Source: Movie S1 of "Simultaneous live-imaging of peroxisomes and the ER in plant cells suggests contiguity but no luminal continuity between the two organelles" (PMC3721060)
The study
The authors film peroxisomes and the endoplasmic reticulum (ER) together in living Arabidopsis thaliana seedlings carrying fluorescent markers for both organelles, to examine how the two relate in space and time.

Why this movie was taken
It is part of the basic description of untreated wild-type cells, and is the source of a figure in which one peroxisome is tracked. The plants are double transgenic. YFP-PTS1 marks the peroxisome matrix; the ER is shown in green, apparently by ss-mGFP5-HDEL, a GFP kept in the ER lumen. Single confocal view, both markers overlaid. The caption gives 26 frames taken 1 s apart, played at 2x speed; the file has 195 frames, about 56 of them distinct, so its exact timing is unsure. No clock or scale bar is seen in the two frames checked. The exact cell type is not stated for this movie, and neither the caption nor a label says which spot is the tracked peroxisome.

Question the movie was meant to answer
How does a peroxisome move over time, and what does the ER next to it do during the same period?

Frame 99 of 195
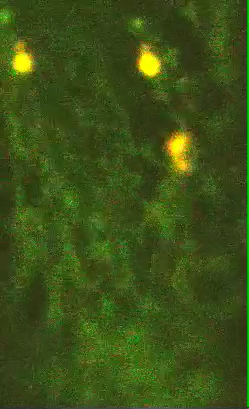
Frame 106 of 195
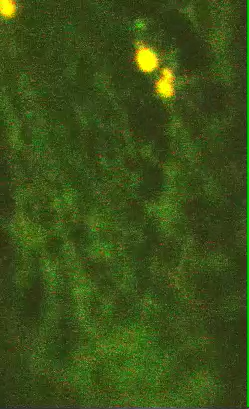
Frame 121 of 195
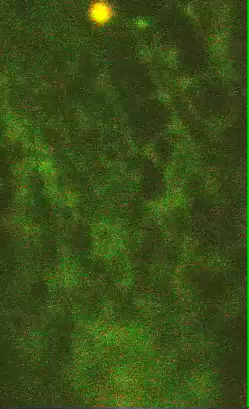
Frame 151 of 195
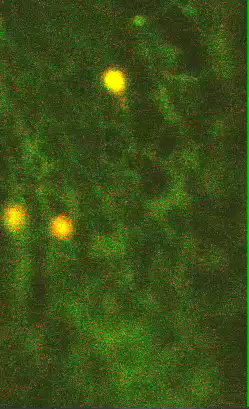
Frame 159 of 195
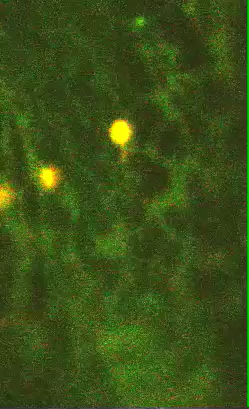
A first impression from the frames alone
The matrix extension appears at the opposite end after the peroxisome reverses. Seen: a faint point leads the outgoing round peroxisome (frames 99-106). After the stall and reversal, an extension is clear on the new leading side from frame 151 and stays there to frame 189 while its length varies. It is not clear at frame 146, when the reversed run has already begun. Inference: if this is one peroxisome, the extension is remade according to travel direction and may be drawn out after movement starts instead of being a fixed tail or a probe that must come first. Limits: identity is uncertain around frame 119, and one-second sampling, focus, channel offset or a small leading peroxisome could mimic it.

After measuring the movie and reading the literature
Two moving peroxisomes carry a protrusion in front
In one Arabidopsis movie, two of five tracked peroxisomes show a thin protrusion on the side they are moving towards, on opposite sides before and after a turn, but we cannot prove that the same organelle came back or when the protrusion formed.

What this movie cannot settle comes first. At f106 two peroxisomes touch and at f114 one is seen, so the returning organelle may not be the one that went out. And at one image per second, a tip made before a run cannot be told from one made just after.

The first reader saw a faint tip in front of a peroxisome both before and after its turn. The tip is there. The movie is 26 images, each repeated about 7.5 times. Background sectors reached 25 in 99% of 229 positions; the tip scored 34 and 34 above the outgoing body (f91, f99), 24 at f106, and 43-64 below the returning one (f151-189). At the near-stall the lower side was empty (-1 to 6). At f144, already moving, it was borderline at 21.

Measured without choosing bright tips, the front exceeded the rear in 18 of 20 steps of this peroxisome and 11 of 11 of a second one; time-shifted pairings did worse in both tracks. The second also seems to flip, though the frame edge cuts it. But this holds for two of five tracked peroxisomes. The other three scored 2/5, 1/5 and 1/2, partly because of touching neighbours. Two early images of the first peroxisome have weak rear signals.

In 25 of 25 clear tips red exceeds green, unlike ER. That makes an ER strand unlikely, but a tiny peroxisome in front would have the same colour. Blur and channel shift fit poorly: the tip is narrow, present at small steps, and the channels are offset by about a pixel.

So association with travel is supported for these two organelles and speaks against a fixed rear tail. That the tip is drawn out after movement starts is not established: one reversal fits, but at f31 the tip points to the next step, and the second peroxisome has it before its fastest steps. Remaking or rotation, motor and membrane continuity are untested.

The paper reports the U-turn and plots the path. A spur is visible in Fig 1A panels 17-22, without comment in the text read; Fig 2 does not bear on it. The nearest paper opened shows chloroplasts moving towards their stromules; peroxules that change direction are also known. What remains new is a front-side extension on two streaming round peroxisomes. Faster imaging with membrane and actin markers over many reversals is needed.

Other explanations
1. Exchange of identity in A (35-40%): at f106 two bodies touch, at f114 one is seen. C moved about 65 px per step and its radius 11.2 is nearer the returning 10.5-10.8 than A's 12.1. The authors mark one peroxisome. This removes A's flip but not the front rule.
2. Small separate peroxisome in front (about 25%): C's rear bead at f91 was plausibly a separate spot at f84; a small spot moves near B at f46-61; touching peroxisomes have the same colour. Against: A's tip on the return is thin, joined to the body and varies 14-30 px.
3. Rotation of the body with one lasting extension (20-25%, overlaps with the best explanation): B's angle goes 300, 335, then 110. Not excluded; at A's stall the upper side is out of frame.
4. ER strand along the track (about 10%): green also enters red; against, colour ratio above. It does explain D1's rear signal.
5. Blur, scan skew, channel shift, repeated frames (<5%): body offset between channels usually <1.5 px (-3 at f174 with a neighbour); tip present at 4-12 px steps; always narrower than the body.
These overlap and do not sum to 100%.

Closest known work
Nearest opened: PMC5815851 (passages): chloroplast movement correlates strongly with stromule direction. Same: thin extension on the side of travel. Differs: plastids, minutes, microtubule extension and actin anchors.
PMC4740372 (passages): Arabidopsis peroxules extend, retract and change direction of extension, shown with the parent body in one place. Differs: high light, no travel comparison seen.
PMC5888202 (passages): MIRO1 pulling gives directed protrusions of mammalian peroxisomes. Differs: microtubules, overexpression.
PMC8154099 (passages): review; peroxules and PEX11a, nothing on travel direction in passages seen.
PMC6284566 opened, no match. PMC152215 not available. Sinclair 2009 not read, so an earlier description may exist.
Left as new: a front-side extension in 2 of 5 tracked round wild-type peroxisomes during second-scale travel.

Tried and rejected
A rule for all peroxisomes: rejected, 2 of 5. Blur, channel offset, repeated frames: unlikely. ER strand for A and B: unlikely. Length set by speed: weak, rho 0.39 with previous step and 0.33 with next, neither corrected for autocorrelation. Tip formed only after movement: not established. Movies 2, 4, 5: not testable. The first script failed on a missing module.

